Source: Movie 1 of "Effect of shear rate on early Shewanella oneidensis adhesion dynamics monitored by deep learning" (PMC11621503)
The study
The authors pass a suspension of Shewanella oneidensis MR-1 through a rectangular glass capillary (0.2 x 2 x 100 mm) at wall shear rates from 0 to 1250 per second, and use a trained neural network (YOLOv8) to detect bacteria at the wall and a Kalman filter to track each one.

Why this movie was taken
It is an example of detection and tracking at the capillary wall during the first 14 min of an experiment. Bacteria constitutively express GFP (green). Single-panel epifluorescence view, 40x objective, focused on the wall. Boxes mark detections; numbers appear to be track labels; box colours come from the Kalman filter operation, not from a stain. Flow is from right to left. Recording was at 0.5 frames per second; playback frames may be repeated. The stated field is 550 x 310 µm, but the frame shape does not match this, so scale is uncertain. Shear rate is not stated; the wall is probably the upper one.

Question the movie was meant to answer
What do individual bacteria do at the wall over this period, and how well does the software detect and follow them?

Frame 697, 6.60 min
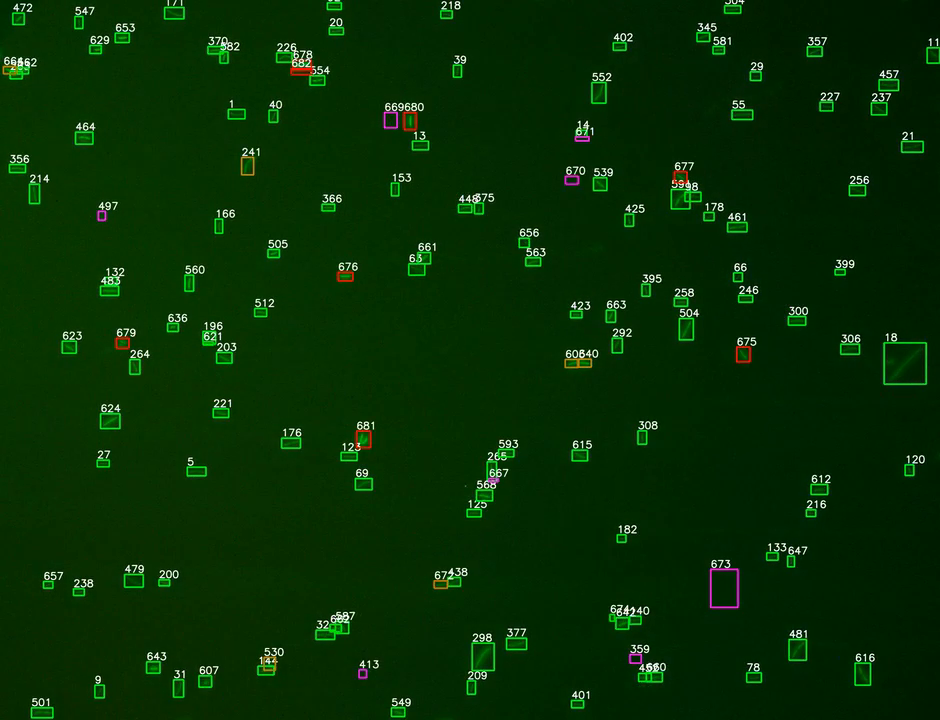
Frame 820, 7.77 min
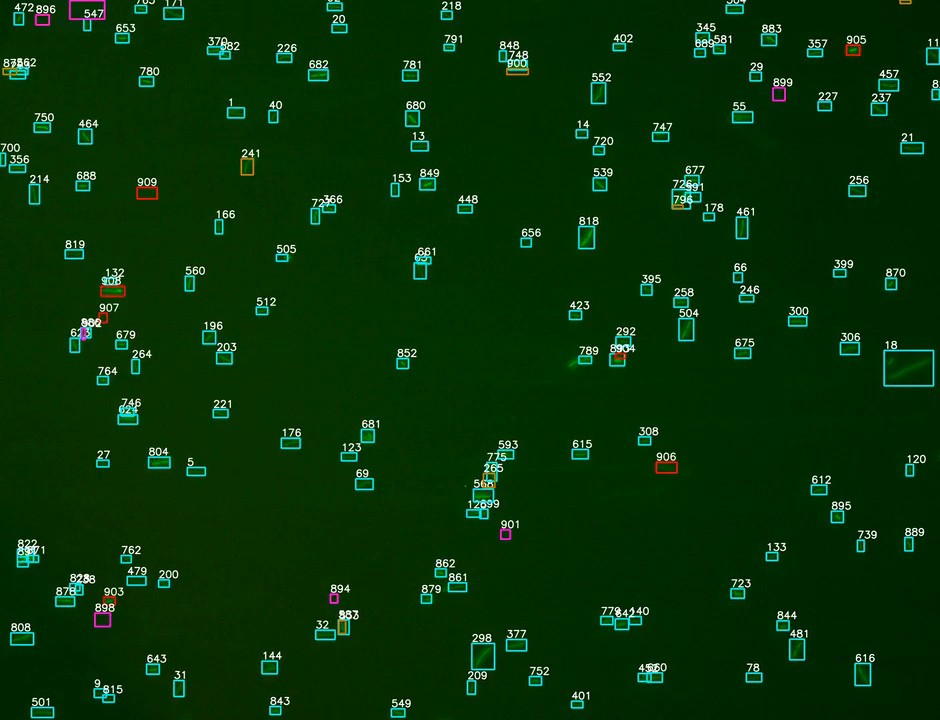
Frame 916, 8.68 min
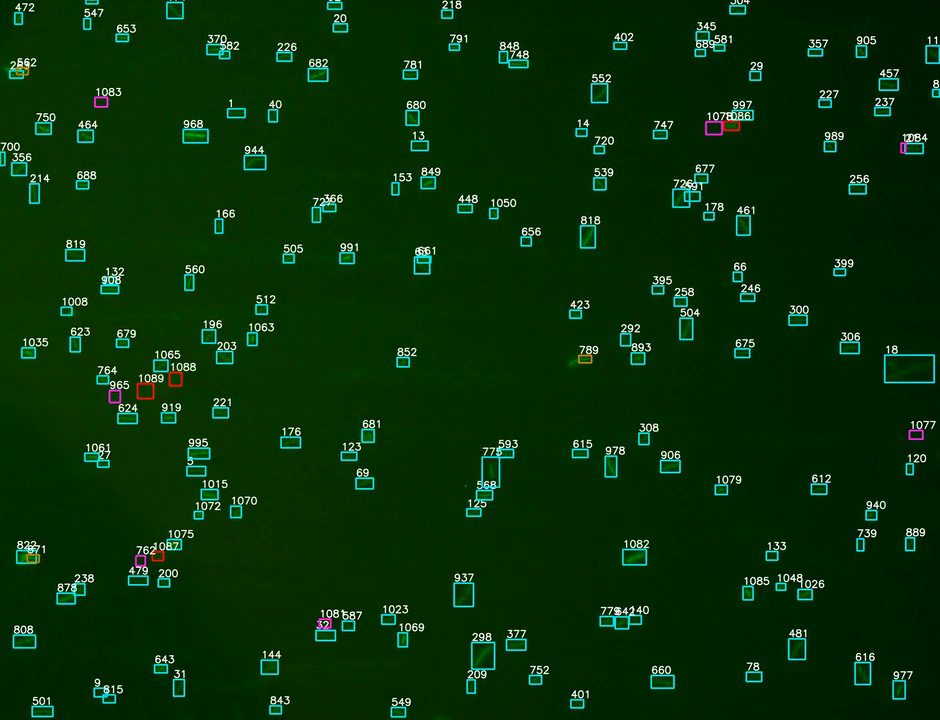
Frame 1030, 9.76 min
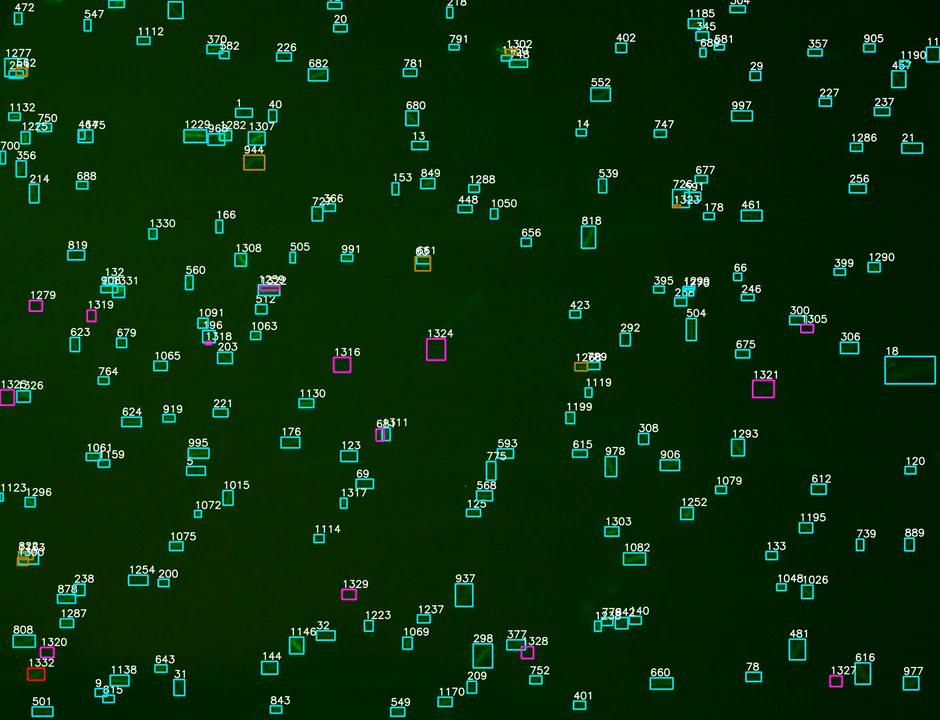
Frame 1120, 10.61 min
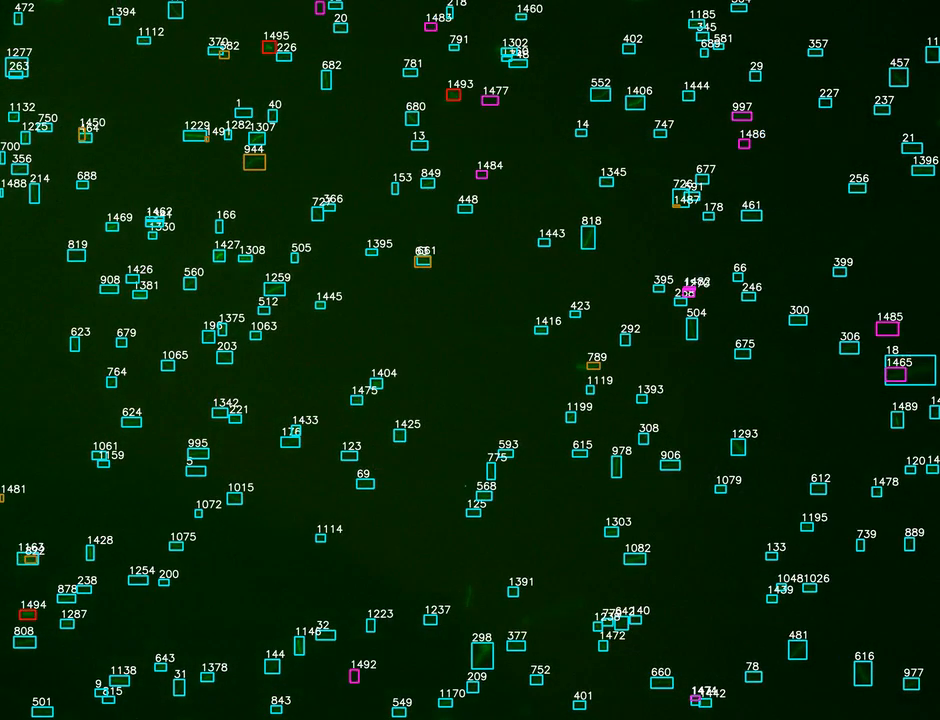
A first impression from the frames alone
Stop-and-go advance with repeated steps of similar length. Cell 679 is still from about 6.6 to 11.1 min. It then advances by 11.67, around 13.2 and by 13.91 min, and probably again at 14.00 as 2211, with pauses between. In the close-ups the later steps look alike, each about one small box width. The 764/1534 pair also advances in separate stages by about 8.0, 10.0, 10.9 and 12.8 min, with less regular steps. Neighbours 196 and 203 stay put, so stage drift is excluded. Type IV pilus retraction, end-over-end flipping, or slip between successive bonds could all give discrete steps. A preferred step length would be informative, but few steps are seen and box positions are coarse.

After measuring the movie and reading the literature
Stuck bacteria hop along glass one way
In one movie, 67 of 228 long-tracked bacteria on the wall shifted noticeably, often in sudden jumps between long rests, and 66 of the 67 went to the same side; the jumps have no proven preferred length, and whether flow drags the cells or they pull themselves was not tested.

A bacterium on glass in a flow is usually described as stuck or gone. Some here are neither: they rest, jump a few micrometres, and rest again. The decisive tests of cause (zero flow, reversed flow, pilus mutants) are not in the material, so the mechanism below is inference.

The stop-and-go part of the first reader's case holds. Cell 679 sits still until about frame 1129, then advances in five detected moves with pauses. Its fluorescence moves with the box. 764/1534 does the same with smaller steps. Drift is excluded: 91 of 228 long tracks moved less than 2 px.

The similar step length does not hold up. Four picked steps of 679 give CV 0.19, but all five give 0.42, against a random median of 0.44; the 173 rightward steps fall off smoothly with no peak. A broad exponential distribution was the reader's own refuting condition. The gradual look of each step may be tracker smoothing.

The direction is the stronger finding. Of 67 tracks that moved more than 5 px, 66 went right; by fluorescence alone it is 75 of 88. The caption says flow runs right to left, so taken literally these cells climb upstream.

Does flow really run left in these frames? Against my reading stand the caption, a left-edge jitter excess over all tracks (134 of 228; absent in static cells), and a free-blob test with no direction. For left-to-right flow: new cells settle rightward, 77 to 4; streaks join lost and new cells rightward 14 times and leftward 3, 12 to 2 in the controlled subset, beyond all 92 time shifts; and one filament pivots on its left end with its free end settling to the right. Upstream swimmers could mimic some streaks, and fast leftward departures could be missed.

On balance passive stick-slip is likeliest (about 0.65): bonds fail, the cell is carried downstream, another tether catches it. Active upstream retraction remains (about 0.25). The nearest opened papers are tethered E. coli moved along flow, re-attaching tethers and Caulobacter's upstream bursts. New here is only the count of such jumps in Shewanella, in one movie.

The source paper treats adhered cells as immobilized and reports residence time and orientation; I viewed only Figs 2 and 5 and part of the supplement. Because long jumps can break a track (679/2211, 764/1534, probably 553/593), some residence times may be cut short, by an amount I did not measure. The next step is to confirm flow direction, then re-read the existing tracks for displacement against shear.

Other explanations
1. Active upstream pilus retraction (type IV or MSHA pili), about 0.25. For: if the caption is right, 66 of 67 movers go against the flow in bursts, as Caulobacter does with Tad pili. Against: newly landed and detached cells also go right and the filament trails right; Caulobacter steps reach only about 0.5 um. Not tested: pilus mutants. 2. Upstream swimming for the right-going streaks, if flow is leftward: about 10% of the inoculum is motile, streak speeds of roughly 15-30 um/s overlap swimming, and fast leftward departures could leave the 150-px window; this weakens the streak evidence but does not explain steps of stuck cells. 3. End-over-end flipping or standing up, with a step set by cell length, about 0.05: no peak in 173 rightward steps, but pole tracking was not possible at this resolution and box shape often changes during jumps. 4. Drift or detector jumps, <0.05 for the main finding: static neighbours and moving fluorescence exclude it for large moves; 2.5-4 px steps may include box-shape noise. 5. Preferred step length: not supported.

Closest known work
Nearest opened: PMC3683016 (passages): E. coli type I pili in a flow chamber; attached cells move micrometres downstream as pili uncoil, and back upstream when flow is reduced. Same: micrometre motion of tethered cells along the flow axis. Differs: flow is stepped by the user, species, reversible. PMC5491521 (opened, passages): reversible tethers that detach and re-attach; rare cells displace several micrometres without detaching. Same: proposed mechanism. Differs: flow stopped, no directed steps. PMC6581867 (opened, passages): Caulobacter moves against flow in repeated bursts by Tad pili, up to about 0.5 um, 2-3 per min. Same: stop-and-go in one direction. Differs: direction known, smaller and more frequent steps. PMC5974025 (opened, passages): Acinetobacter in flow; its references name shear-dependent stick-and-roll adhesion of E. coli (Thomas 2004), not opened, likely the closest phenomenon. PMC12393216 (abstract only): Thermus moves upstream by type IV pili. PMC6668461 (abstract only): surface rheotaxis of swimming E. coli. What is left as new: counts of one-way, minute-spaced jumps in S. oneidensis during the first 14 min, in one movie.

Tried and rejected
Free-blob displacement, lag 1 and 2: no direction. Vanished box to new red box: 0-15 px 4 right 0 left, 15-30 px 2 right 3 left, 30-60 px 9 right 4 left, 60-90 px 4 right 2 left; over 300 px near control except at 0-50 px; vanished box to blob likewise unclear. Coasting lost boxes: 34 right, 17 left, but these carry the tracker's own velocity. Edge jitter: left excess in all tracks, none in static cells; top edge of static cells jitters slightly more than bottom, p = 0.02, which shows the size of bias this test can have. Last positions before loss: 15 right, 4 left, mixed with stepping. Box growth extends right (+4.0 px) more than left (-1.0 px), confounded with stepping. First filament crop missed the cell; redone in a check. Duplicate-frame test was uninformative.

